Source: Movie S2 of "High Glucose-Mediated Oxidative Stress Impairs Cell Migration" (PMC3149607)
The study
The authors culture several cell types (CHO.K1, NIH-3T3, mouse embryonic fibroblasts, rat skin fibroblasts) in 5 mM D-glucose (low glucose, the control), 25 mM D-glucose (high glucose) or 25 mM L-glucose (osmotic control), and compare steps of cell migration such as protrusion, adhesion and polarity.

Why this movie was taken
It is the high-glucose half of a pair; Movie S1 shows control cells in low glucose. CHO.K1 cells were kept in high-glucose medium for 3 days, then plated on fibronectin (2 µg/ml for this cell line) at 37°C under conditions that promote migration. Single panel of transmitted light, apparently phase contrast, with no fluorescent marker. The clock printed in the frames runs from 0 to 1800 s (30 min); 91 frames, so about 20 s apart. No scale bar is visible in the frames supplied.

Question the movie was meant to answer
How do the edges of CHO.K1 cells cultured in high glucose behave over 30 min?

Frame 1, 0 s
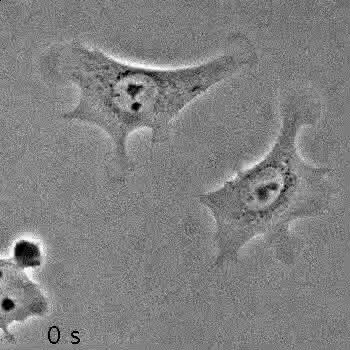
These CHO.K1 cells are fibroblast-like crawlers held to fibronectin by integrins. Normally, Rac- and Arp2/3-driven actin assembly pushes out a thin lamellipodium, new adhesions anchor it, and myosin II pulls on those anchors to bring the body forward and release the rear. Directed migration needs these steps confined to one front. The experiment asks whether three days in high glucose alters how the edges protrude, hold and withdraw.

At the start, two whole cells are well spread but have no single dominant front. Each sends several arms in different directions, and some arms end in broad, faint fans, thin enough to give little phase contrast and probably lamellipodia. Between arms the margins curve smoothly inward, as expected where contractile actin bundles are strung between adhesion sites; the long concave edge beside the upper cell's nucleus has a bright phase halo, suggesting a thicker, non-protruding side. The nuclei lie centrally with dark nucleoli, and granular organelles crowd around them, so both cells look healthy. A third cell, partly in view, touches a compact, dense body that could be a rounded cell or debris.

One frame cannot show which fans are advancing, nor whether this multipolar shape is due to glucose; that needs time and the low-glucose control.

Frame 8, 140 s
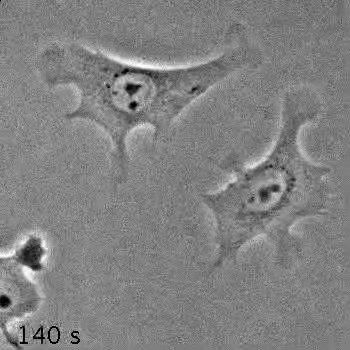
The two whole cells keep several protrusive fronts running at once and gain little ground. In 140 s, the upper cell's right-hand fan spreads slightly outward, while the faint apron around its lower arm narrows, leaving a thinner tip. The lower cell keeps its broad upper fan. Actin assembly probably continues at these scattered sites, but no fan prevails, so the nuclei stay nearly in place. The curved margins between arms largely hold, consistent with tension balanced between adhesions, although the bay beside the upper cell's lower arm widens a little.

The fastest change is in the dense body beside the third cell: smooth at first, it is lobed by 80 s and keeps changing outline. Such active reshaping makes debris, one of my earlier options, unlikely; it is probably a blebbing rounded cell or a thick, ruffling part of the neighbour. The third cell's adjacent corner loses a dark, thicker patch, probably a collapsing ruffle. Without the control, none of this can be assigned to glucose.

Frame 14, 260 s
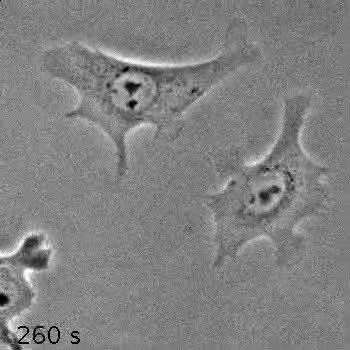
The cells are trading protrusion at one site for withdrawal at another, still without choosing a front. The lower cell's broad upper fan shrinks into a narrower, darker arm, with its tip drawn back, so actin assembly there has probably fallen behind retraction. Meanwhile a faint, thin sheet, probably a new lamellipodium, spreads beside its nucleus where a bright, thick margin had been.

The upper cell does the same: its left fan loses its lower lobe, opening the neighbouring bay, and its lower arm thins and shortens slightly, while a small new edge appears beside that arm and a narrow lobe stands out on the right arm. The nuclei barely move, so these exchanges yield no net migration.

The dense body splits into two lobes, and the lower one spreads outward and pales as it presumably thins. Its broadening link to the third cell favours a thick, ruffling protrusion of that cell over a separate rounded cell. That cell's nearby margin withdraws slightly.

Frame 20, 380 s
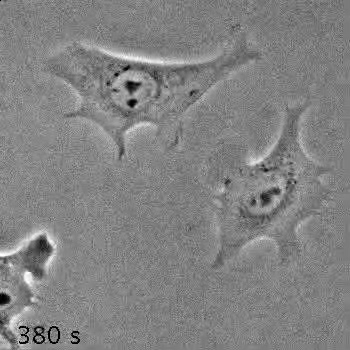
The cells keep remodelling their edges locally, with protrusion and withdrawal running side by side. In the third cell, the two dense lobes fuse by about 320 s into one plate that stays broadly continuous with the cell, strengthening the case for a ruffling protrusion of that cell. The plate then becomes angular, with a dark outer corner, but gains little ground; the membrane is probably folding and thickening there rather than anchoring to fibronectin.

The upper cell steadily shortens its lower arm, as expected if contraction outpaces weak adhesion at the tip. Beside it, the small new edge extends and acquires a dark ridge, perhaps a ruffle or fold. The lobe on its right arm narrows after about 320 s to a thin upper prong with a dark tip, so that the arm now ends in a fork, as if the sheet were collapsing between two sites that still hold.

The lower cell's upper arm draws back further, while the faint sheet beside its nucleus persists and the margin behind it loses its halo, consistent with flattening. The nuclei still scarcely move.

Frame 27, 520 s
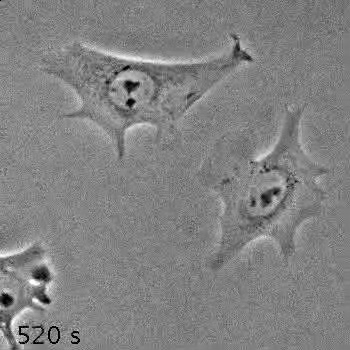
The third cell's thick plate resolves into separate parts. Its upper corner pales and draws back slightly into a thin sheet clearly continuous with the cell, confirming that it belongs to that cell. Dark material concentrates at the plate's lower end and is a compact lump by 440 s; by 480 s a second dark ridge stands beside it where a fine spike had projected. Ruffling has probably shifted along the margin, with upfolded membrane thickening there instead of gaining ground.

The upper cell's right arm loses the last of its fan: the web between its two prongs draws in and darkens, as if the lamellipodium collapsed while two sites stayed anchored. The small edge beside its lower arm curls into a dark rim, then pales by 520 s to a faint rounded lobe, probably unfolding into a thin sheet. The left arm keeps a narrow, pointed end and gains no clear ground.

The lower cell's faint sheet beside the nucleus widens modestly, making it the most persistent protrusion here, yet the nucleus does not clearly follow.

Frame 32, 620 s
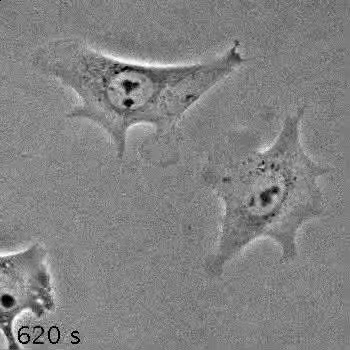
The upper cell now pairs withdrawal on one side with protrusion on two others. Its forked right tip shortens, mostly after 560 s, and leaves a fine strand that is probably a retraction fibre still stuck to fibronectin, so contraction seems to be overcoming adhesion there. Its left end, pointed until about 560 s, opens into a very thin advancing sheet. The faint lobe beside the lower arm also spreads into a rounded lamellipodium, gaining a faint dark rim by 600 s, perhaps an early ruffle. Two competing sheets and a nearly stationary nucleus still argue against a settled front.

The third cell's dark lumps pale and break up into a flatter margin, with little outward gain, as expected if ruffles sink back into the cell.

In the lower cell, dark granules spread from the nucleus toward the persistent sheet and the bay beside it recedes, suggesting that thicker cytoplasm is filling in behind the protrusion. Its lower-left foot also widens slightly.

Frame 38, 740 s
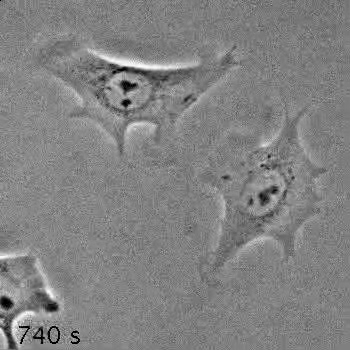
The third cell now pulls one stretch of its margin taut while ruffling narrows to a corner. Its upper corner draws back and the side below straightens into a bright-edged line, as expected if contractile actin spans two anchored points. At the lower end, scattered dark material regroups by 640 s into one thick lump that moves modestly outward, probably a ruffle, so the flattening there was brief.

The upper cell keeps redistributing protrusion. Its left sheet advances further and a dark band forms across it from about 660 s, probably a ruffle or fold behind the edge. Its right tip thins and shortens slightly, yet a faint new sheet bulges from that arm's upper side. The rim of the sheet beside the lower arm curls more distinctly around 660 s, then fades, leaving a short spike nearer the body; the sheet has largely withdrawn or become too thin to follow.

The lower cell's foot widens from a blunt, dark end into a paler fan, probably a new lamellipodium, while its upper arm narrows and forks. Nuclei barely shift, so protrusion still yields no net travel.

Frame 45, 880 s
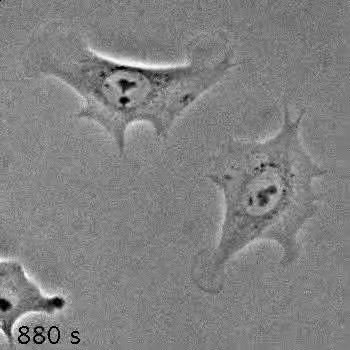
The upper and lower cells are now building thin lamellipodia at the ends of separate arms. The upper cell's new sheet swells into a rounded fan along the right arm's upper side, while that arm's forked tip shortens. Its left fan spreads so thin that its edge nearly vanishes. The lower cell's foot grows into a rounded lobe with a fine rim, most clearly after 800 s, so Arp2/3-driven assembly probably continues there.

The lower cell's long-lived sheet beside the nucleus now has firmer, cornered edges and a faint spike, and seems to draw in slightly. It may be giving way to tension between anchored points. Both nuclei stay nearly still, so neither cell has committed to a front.

The third cell's upper corner withdraws and its taut margin bows inward. Its dark lump rounds up by 780 s, stretches outward until about 840 s, then narrows into a necked knob. This looks less like the simple ruffle I proposed than a thick, poorly spread protrusion left projecting as the cell edge contracts around it.

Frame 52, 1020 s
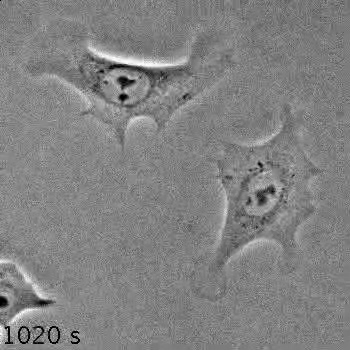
The third cell is now withdrawing its knobbed corner. The thick knob persists to about 920 s, elongates by 960 s and then thins into a short spike as the margin above it straightens and draws in. This fits my view of a poorly spread protrusion left behind by contraction, now being resorbed while its tip probably stays anchored.

The upper cell shows its first hint of a shared direction. The fan on its right arm grows away from the nucleus and the forked tip there fades, probably flattening into the sheet. Its left fan also extends a blunt corner outward. On the opposite side the bay between the lower arms deepens, one arm shortens slightly and the side spike shrinks. The nucleus shifts slightly toward the bright edge, a move between the two fans that follows neither arm. That edge still separates the fans, so this is not yet one front.

The lower cell's foot advances modestly and pales, while the sheet beside its nucleus loses its spike and retreats, supporting the suspected retraction. Its nucleus stays put.

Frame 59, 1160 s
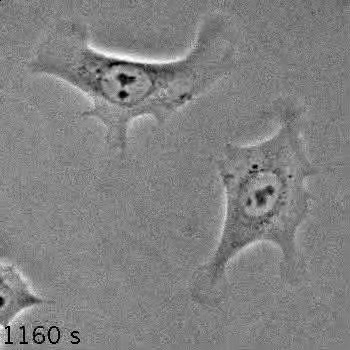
The upper cell keeps both fans on the side of its bright edge, but its body does not follow either arm. The fan on its right arm advances away from the nucleus, and the taut bright edge now curves up along the arm's inner side. On the opposite side, one of its two lower arms shortens to a stub, while the other acquires a new bay and a blunter tip. The nucleus and bright edge move together by a small fraction of a nuclear diameter, across the line of the arms. This could mean that the two fans pull against each other, leaving only a sideways resultant. The left fan draws in slightly, so the front is still divided.

The lower cell withdraws its once-persistent sheet: the margin notches inward and leaves a fine strand, probably a retraction fibre. Its upper arm instead broadens into a dark tip after about 1100 s, perhaps a ruffle, and its lower-right arm lengthens modestly. Its foot advances more slowly and the nucleus stays put.

The third cell's spike shrinks to a cone trailing a thin fibre, supporting an anchored tip, while its nucleolus shifts slightly away: the corner is behaving like a rear.

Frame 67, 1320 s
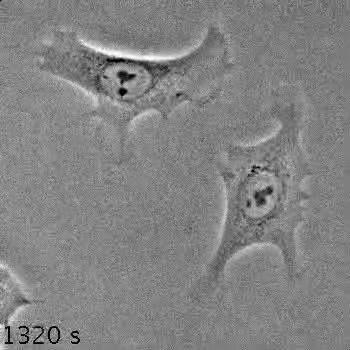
The third cell is now clearly pulling its rear in: its cone shortens toward the body, its ragged upper margin smooths into a taut line, and its nucleolus moves out of view, away from the corner. A fibre still trails from the tip, so contraction is probably outpacing release of the last adhesions.

The upper cell keeps protruding at its right arm, but from a different edge. The outer fan stops gaining ground and becomes dark and jagged, with a pointed upper corner, consistent with ruffling or local pulling on adhesions. From about 1240 s, a dark ridge lengthens along the arm's lower side, where a thin sheet spreads and a new bay forms behind it. The left fan draws in and turns jagged. Meanwhile the lower arm gains a very faint, rimmed sheet on both sides of its dark core from about 1260 s, probably a new lamellipodium. The nucleus edges slightly toward the bright margin.

The lower cell loses its foot's rounded rim by about 1260 s, leaving a narrower tip, so that lamellipodium has probably collapsed. Its upper arm regrows a fan, plain by 1200 s, while its side margin breaks into small notches and spikes. Its nucleus still does not travel.

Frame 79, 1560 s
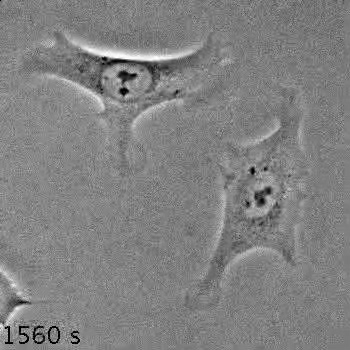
The upper cell now protrudes from three sites at once. The dark ridge along its right arm's lower side lasts until about 1400 s, then breaks up as the point between the two bays withdraws; by 1520 s a smooth, taut margin runs from the lower arm to the base of the right arm. Contraction there has probably overcome a weak adhesion. The right arm itself keeps an active edge, for a broader dark band re-forms farther out along its lower side by 1540 s. Meanwhile the left fan extends clearly from about 1440 s. The lower arm's sheet keeps advancing and gathers into a distinct rimmed lobe on one side. The nucleus stays put, as expected if these sites pull in different directions.

The lower cell restarts protrusion at its foot, where a rounded, rimmed lobe reappears, so the earlier collapse did not disable that site. Its lower-right arm shortens to a dark point, while the notched side margin smooths. Its nucleus remains stationary.

The third cell's cone hardly shortens further; its fine fibre remains visible, consistent with a tip still anchored and resisting release.

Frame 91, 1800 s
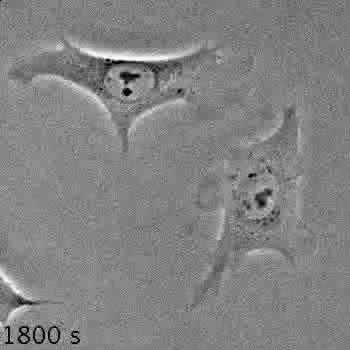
The upper cell ends the movie stretching in two opposed directions while its lower arm collapses. From about 1580 s its right arm spreads a broad, very thin sheet, probably a lamellipodium, toward the lower cell; its rim advances about a third of a nuclear diameter by 1640 s, then slows, and another faint lobe appears beyond the arm's end from about 1660 s. The left fan narrows and extends into a darker, hooked lobe. The lower arm's lobe is lost by about 1600 s, then the tip darkens and draws up into a short spike as both flanking margins pull smooth, as expected if contraction outruns weak adhesion. The nucleus hardly moves between the rival fronts.

The lower cell again loses its foot lamellipodium, which narrows, forks and ends as a pointed strand. Its upper arm shortens and darkens too. From about 1740 s a faint rounded sheet appears beside the nucleus, near the earlier withdrawn one, probably a new lamellipodium.

The third cell's cone stops retracting and its fibre becomes more conspicuous without lengthening much, so its tip still resists release.

Over 30 minutes the two whole high-glucose cells formed many short-lived protrusions without sustained polarity. That would fit poorly stabilised adhesions, but adhesions were not imaged, and this movie alone cannot blame glucose.

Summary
CHO cells crawl by coupling actin-driven protrusion, integrin adhesion to fibronectin and myosin contraction, none of which is labelled here. The two whole cells protruded repeatedly without committing to one front. The upper cell's fan on its right arm collapsed to a forked tip by 520 s, which then shortened. A new fan grew there from about 740 to 1160 s, and after about 1580 s a third, very thin sheet spread from the arm's lower side. Its left fan advanced, drew in and advanced again, and its lower arm grew and lost a faint sheet between about 1260 and 1600 s. The lower cell lost its upper fan by 380 s and regrew one by 1200 s, held a sheet beside its nucleus until about 1020 s, and extended a foot lamellipodium that collapsed, re-formed and collapsed again. Over 30 minutes the upper nucleus moved only about a third of its diameter, toward the bright edge and along neither arm, and the lower nucleus about a sixth. The third cell differed: its thick, ruffling corner became a knob, then a cone (1160 s) with a trailing fibre that lasted to 1800 s, while its nucleolus left view after 1160 s. That corner behaved like a retracting rear.

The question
The edges of the high-glucose cells are active but unstable: thin sheets form at several arms, last minutes, then withdraw, often leaving pointed tips or fine strands. The right arm of the upper cell (0, 520, 1160, 1680 s) and the foot of the lower cell (740, 1160, 1320, 1560, 1800 s) show this best. Smooth concave margins between arms last longer. In the low-glucose control (Movie S1), the two whole cells are compact or elongated and carry thick, dark ruffles. One keeps a tapered rear and ruffles mainly at its other end and one flank, and its nucleus travels roughly one nuclear diameter or more. The other moves its ruffling from its ends to one side and then to one end. Control fronts therefore also relocate; the contrast is in the number of competing arms and the distance travelled. Two whole cells per condition, a third cut off by the field, and faint edges limit this to a suggestion, and only the L-glucose control could separate glucose from osmotic effects. The legend of the paired paxillin movies reports fewer mature adhesions in high glucose, which would fit poorly held protrusions, but these cells' adhesions were not imaged.

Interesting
1. The upper cell keeps one taut, bright concave edge beside its nucleus throughout, while other margins turn over; fans grow at both its ends but never through its middle. It may be a lasting contractile, Rac-poor side that biases where protrusion can occur; in other fibroblasts Rac is needed for lamellipodia (PMC3817791). Its persistence is clear; the mechanism is a guess. Live myosin II and Rac reporters, plus ROCK inhibition, would test it.

2. Both whole cells rebuild protrusions near earlier ones: the upper cell's right arm bears three successive sheets, the lower cell's foot lobe returns by 1560 s, and a faint sheet reappears beside its nucleus by 1800 s. Residual adhesions might mark these sites. My confidence is moderate for the arm and foot, low for the sheet, and chance is possible. Paxillin imaging and edge kymographs across many cells would help.

3. The third cell's ruffling corner becomes its apparent rear, with a fibre still extended at 1800 s. This could mean slow adhesion release during a polarity change. The retraction is clear, but migration is uncertain because its front is out of view. A wider field, integrin imaging and varied fibronectin density would test it.

